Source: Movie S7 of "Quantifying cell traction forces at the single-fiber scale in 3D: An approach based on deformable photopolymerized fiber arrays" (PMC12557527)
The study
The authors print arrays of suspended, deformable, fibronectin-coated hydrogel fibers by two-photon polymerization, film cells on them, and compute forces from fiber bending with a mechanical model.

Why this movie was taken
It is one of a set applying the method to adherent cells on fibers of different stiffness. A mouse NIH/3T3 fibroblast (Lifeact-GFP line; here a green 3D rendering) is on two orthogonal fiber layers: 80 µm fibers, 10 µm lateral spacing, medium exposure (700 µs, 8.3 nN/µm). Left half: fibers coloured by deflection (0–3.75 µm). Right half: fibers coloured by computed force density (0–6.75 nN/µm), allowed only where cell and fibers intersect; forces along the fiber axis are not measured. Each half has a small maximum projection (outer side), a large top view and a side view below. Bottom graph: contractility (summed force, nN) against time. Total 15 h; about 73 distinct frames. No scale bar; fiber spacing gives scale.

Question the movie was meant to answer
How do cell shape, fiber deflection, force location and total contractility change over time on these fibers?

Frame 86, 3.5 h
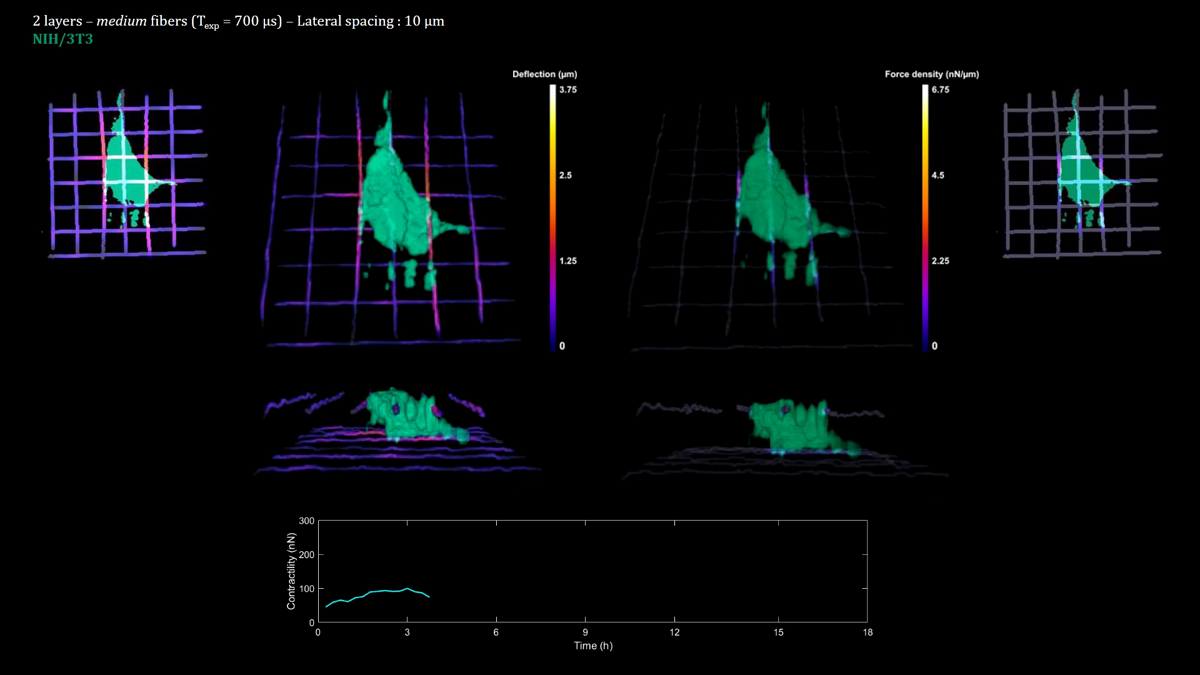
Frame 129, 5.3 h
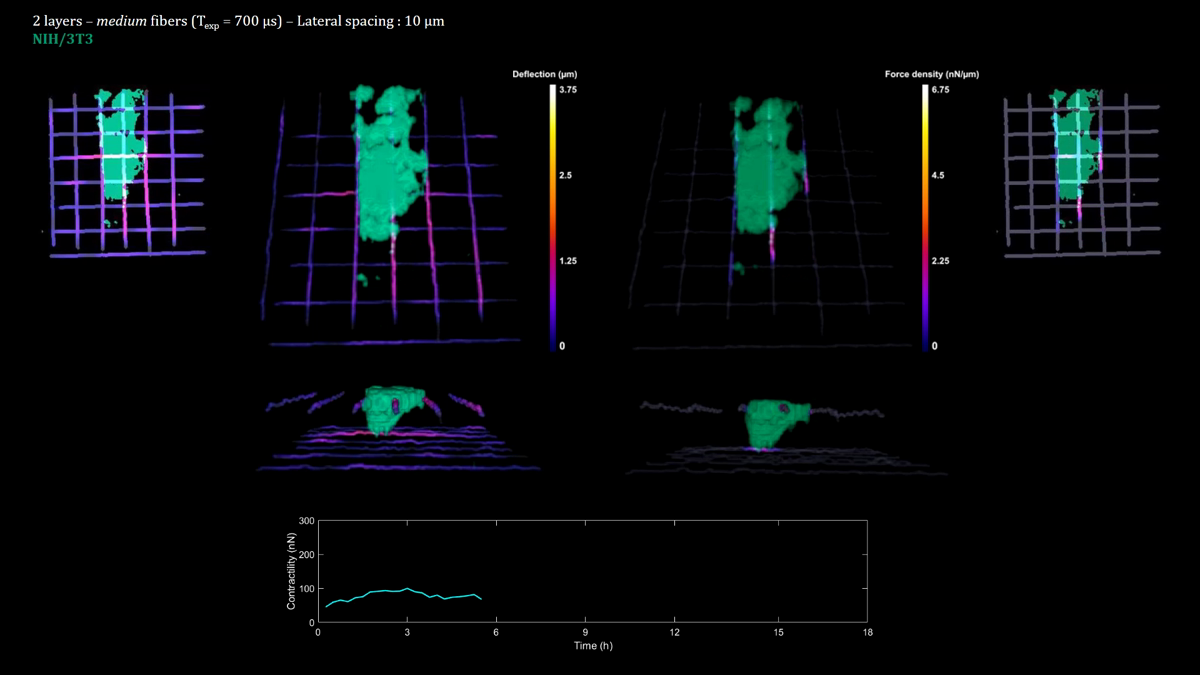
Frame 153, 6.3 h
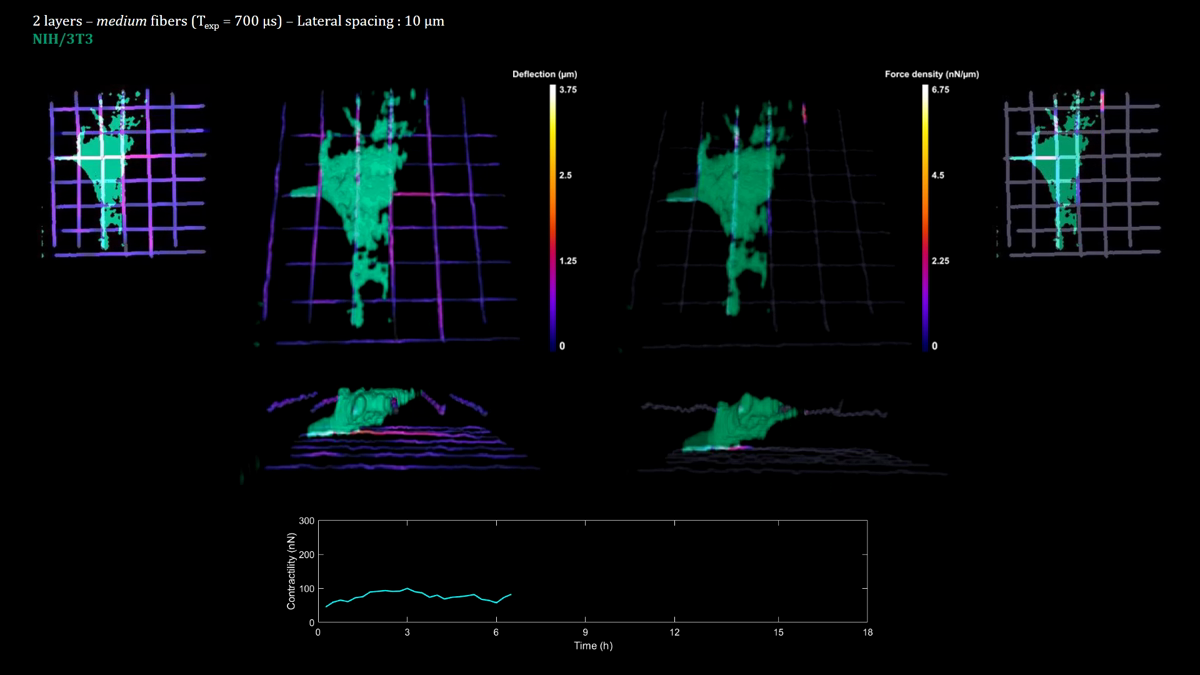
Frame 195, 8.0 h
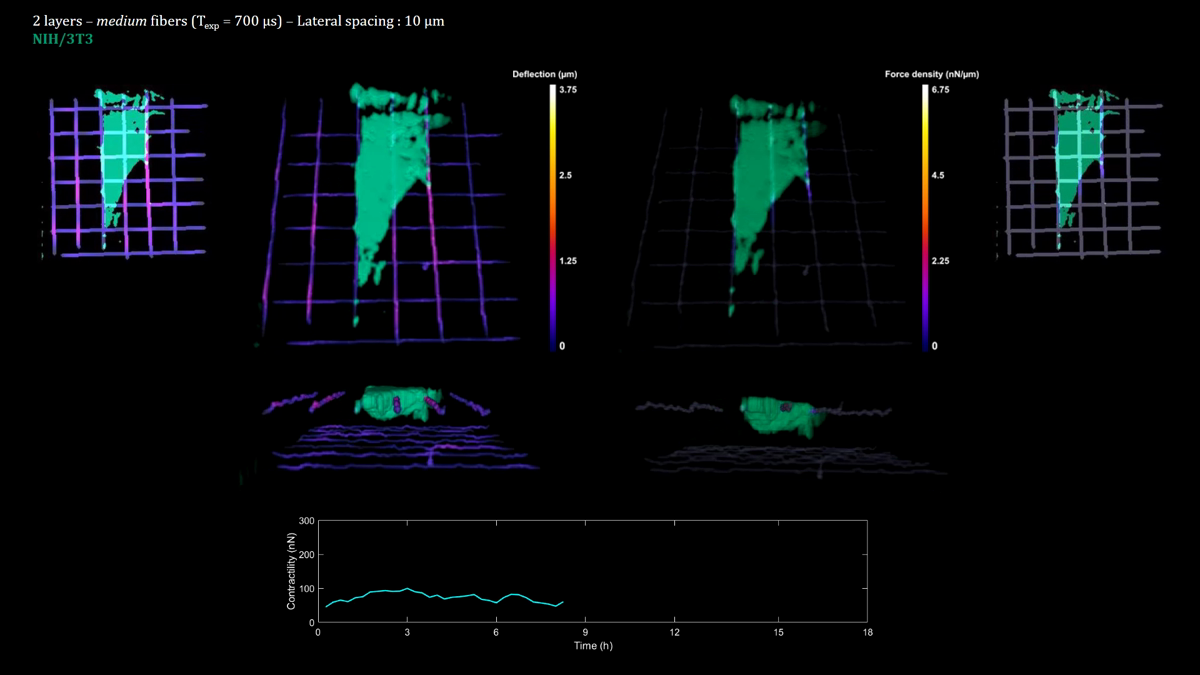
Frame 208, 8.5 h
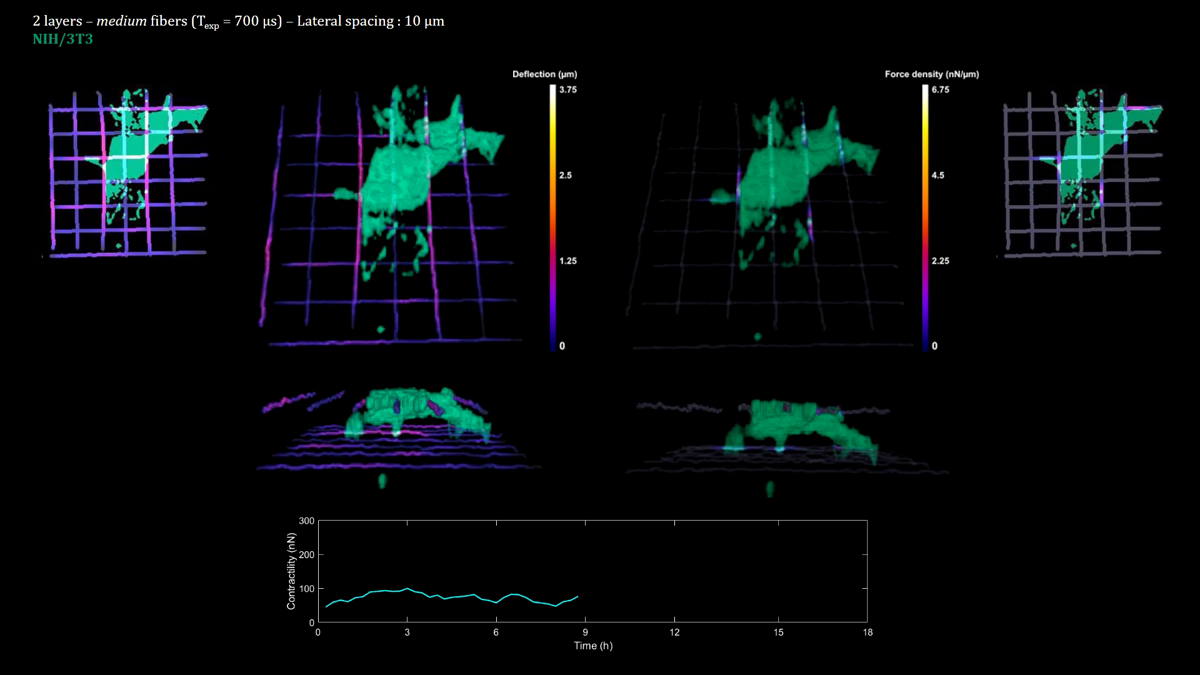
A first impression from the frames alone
Sideways position swings back and forth, with wider and apparently quicker reversals later. By eye, the body or its main protrusion leans to one flank at about 3.5-4.3 h, to the other at 6.3-7.3 h, then reverses again around 9.3-9.8, 11.0, 12.5-12.9 and 13.7-14.1 h, and is moving back at 15.0 h. Gaps between extremes seem to shorten from roughly 3 h to about 1.5 h, and the excursions widen after 8 h. The notes describe single steps and reversals but not this alternation. A mechanochemical polarity oscillator could produce it, with the loaded side releasing and the opposite side taking over. Reflection from the edges of a small array, or chance in a single cell, could also do so.

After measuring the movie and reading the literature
Cell wanders side to side on small grid
One fibroblast on a tiny walled fiber grid changes sideways direction six times in 15 hours, but the number and timing of the turns are no more regular than chance wandering would give, so no internal clock is needed to explain them.

The decisive test, many single cells on narrow and wide arrays, cannot be made with these movies. The only wide array opened (S3) holds many touching HUVECs for 8 h. What follows concerns one fibroblast, with four single-cell movies for comparison.

This cell does swing from flank to flank. All six listed turns are present: right 4.25 h, left 7.25 h, right 9.75 h, left 11.0 h, right 12.5 h, left 14.0 h. The two display panels agree (r = 0.999).

The two trends are weaker. Excursions of 12, 27, 32, 20 and 20 um are wider after about 7 h but do not keep growing. Intervals of 3.0, 2.5, 1.25, 1.5 and 1.5 h do not establish a shortening (p = 0.13). What changes is speed, from 7-8 to 20-27 um/h after about 5 h, as the cell finishes its first spreading. The other two fibroblasts also speed up, S6 later and less; the two HUVECs do not.

An oscillator is not needed. Random walkers with the same steps and persistence, kept in the observed range, turn as often and as regularly. None of eight traces from four movies is periodic (p = 0.12-0.65), while a synthetic 3 h oscillation was detected (p = 0.002). Short traces could still hide an irregular oscillator.

Nor have I shown that the walls do it. At four of six turns the leading edge is at the fiber ends, but two turns happen 12-13 um short of them, and edge contact is frequent anyway. A walker without walls is not rejected for this cell (turns P = 0.078, range P = 0.11) or for S6; confinement is clear only in S8 and S9 (P = 0.006 and 0.012). Edge contact in S6 is at chance level.

The proposed cause, release of the loaded side, is untested: the fiber-color proxy follows cell position, and motion was if anything toward the loaded fiber (20 of 30). No signaling reporter exists here.

The source paper passages and Figs. 1, 3, 4 and 5 report forces, deflection and layer use, not trajectories; SI Note 3 shows force bursts in a HUVEC. Turning in small adhesive spaces is known: cells on short lanes run end to end and turn with about 100 min reversals, though not on the shortest, 70 um lane, and spontaneous reversals are common. Only the setting is new, so interest is low.

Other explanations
1. Mechanochemical polarity oscillator, loaded side releasing (about 10%). For: the late x trace fits a damped complex-root AR(2), though a persistent walk may too; the last three intervals are close (1.25, 1.5, 1.5 h); the free-walk null is only marginally compatible (P = 0.078); out-of-phase lamellipodia are published (PMC5436877). Against: 0 of 8 traces periodic; best periods differ (2.1-5.3 h). With about 33 points per trace a weak or irregular oscillator could be missed. Load test: this cell moved toward the brightest fiber in 20 of 30 large moves, not plain release, but the proxy tracks position (r = -0.87) and hides fibers under the cell; inconclusive. Rac/RhoA activity: not testable.
2. True shortening of period (about 5%): p = 0.13, flat after 9.75 h, and faster motion would also shorten crossings.
3. Circling round the frame (under 5%): net turns 0.99 (S7, partly angle noise near the centre), 1.15 (S8), -0.23 (S6); swept area opposite in S7 and S8.
4. Drift, rendering or segmentation artefact (under 5%): grid stays put; panels agree, but they share one source stack. The lower layer is missing from the render at 12.5 h; the cell mask is intact.
5. Phototoxic, medium or neighbouring-cell effects: not excluded.

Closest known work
Nearest: PMC7153896 (Zhou 2020, passages opened): MDA-MB-231 cells on fibronectin lanes move end to end quasi-periodically and turn at the ends, mean reversal about 100 min. Same: turns in a small adhesive area, irregular timing. Differs: flat 1D lanes, cancer cells, about 100 per length. Against my reading: their 70 um lane gave no periodic motion, so a space near 80 um need not give end-to-end runs.
PMC11062138 (review, passages opened): spontaneous reversals, turning at ends of short lanes; long-time-scale reversals are read as oscillation by some and noise by others.
PMC5436877 (passages opened): melanoma on post arrays, random, persistent or oscillatory lamellipodia, with a Rac/Rho-ECM model.
PMC12392504 (passages opened): limit-cycle hopping between two squares, stationary on average in rectangles.
PMC5809563 (listing only): migration on suspended nanofibers.
Left as new: only the setting, one 3T3 on two crossed deformable fiber layers.

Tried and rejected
Autocorrelation: minimum -0.33 at 2.0 h, following maximum only 0.06. Spectral test: 0 of 8 traces, p = 0.12-0.65. Circling: no consistent sense. Load-side release: confounded. Interval permutation p = 0.13. Edge contact: high in S7 and S8, not S6, and biased. Walls as necessary cause: not shown, free walk not rejected in S7 or S6. Wide-array test: S3 unusable, crowded HUVECs. Speeding up after spreading as a general rule: clear in S7 and S8, later and smaller in S6 (9-10 to 14, then 24 um/h), not seen in HUVEC S9 or S12, so kept to the three fibroblasts.

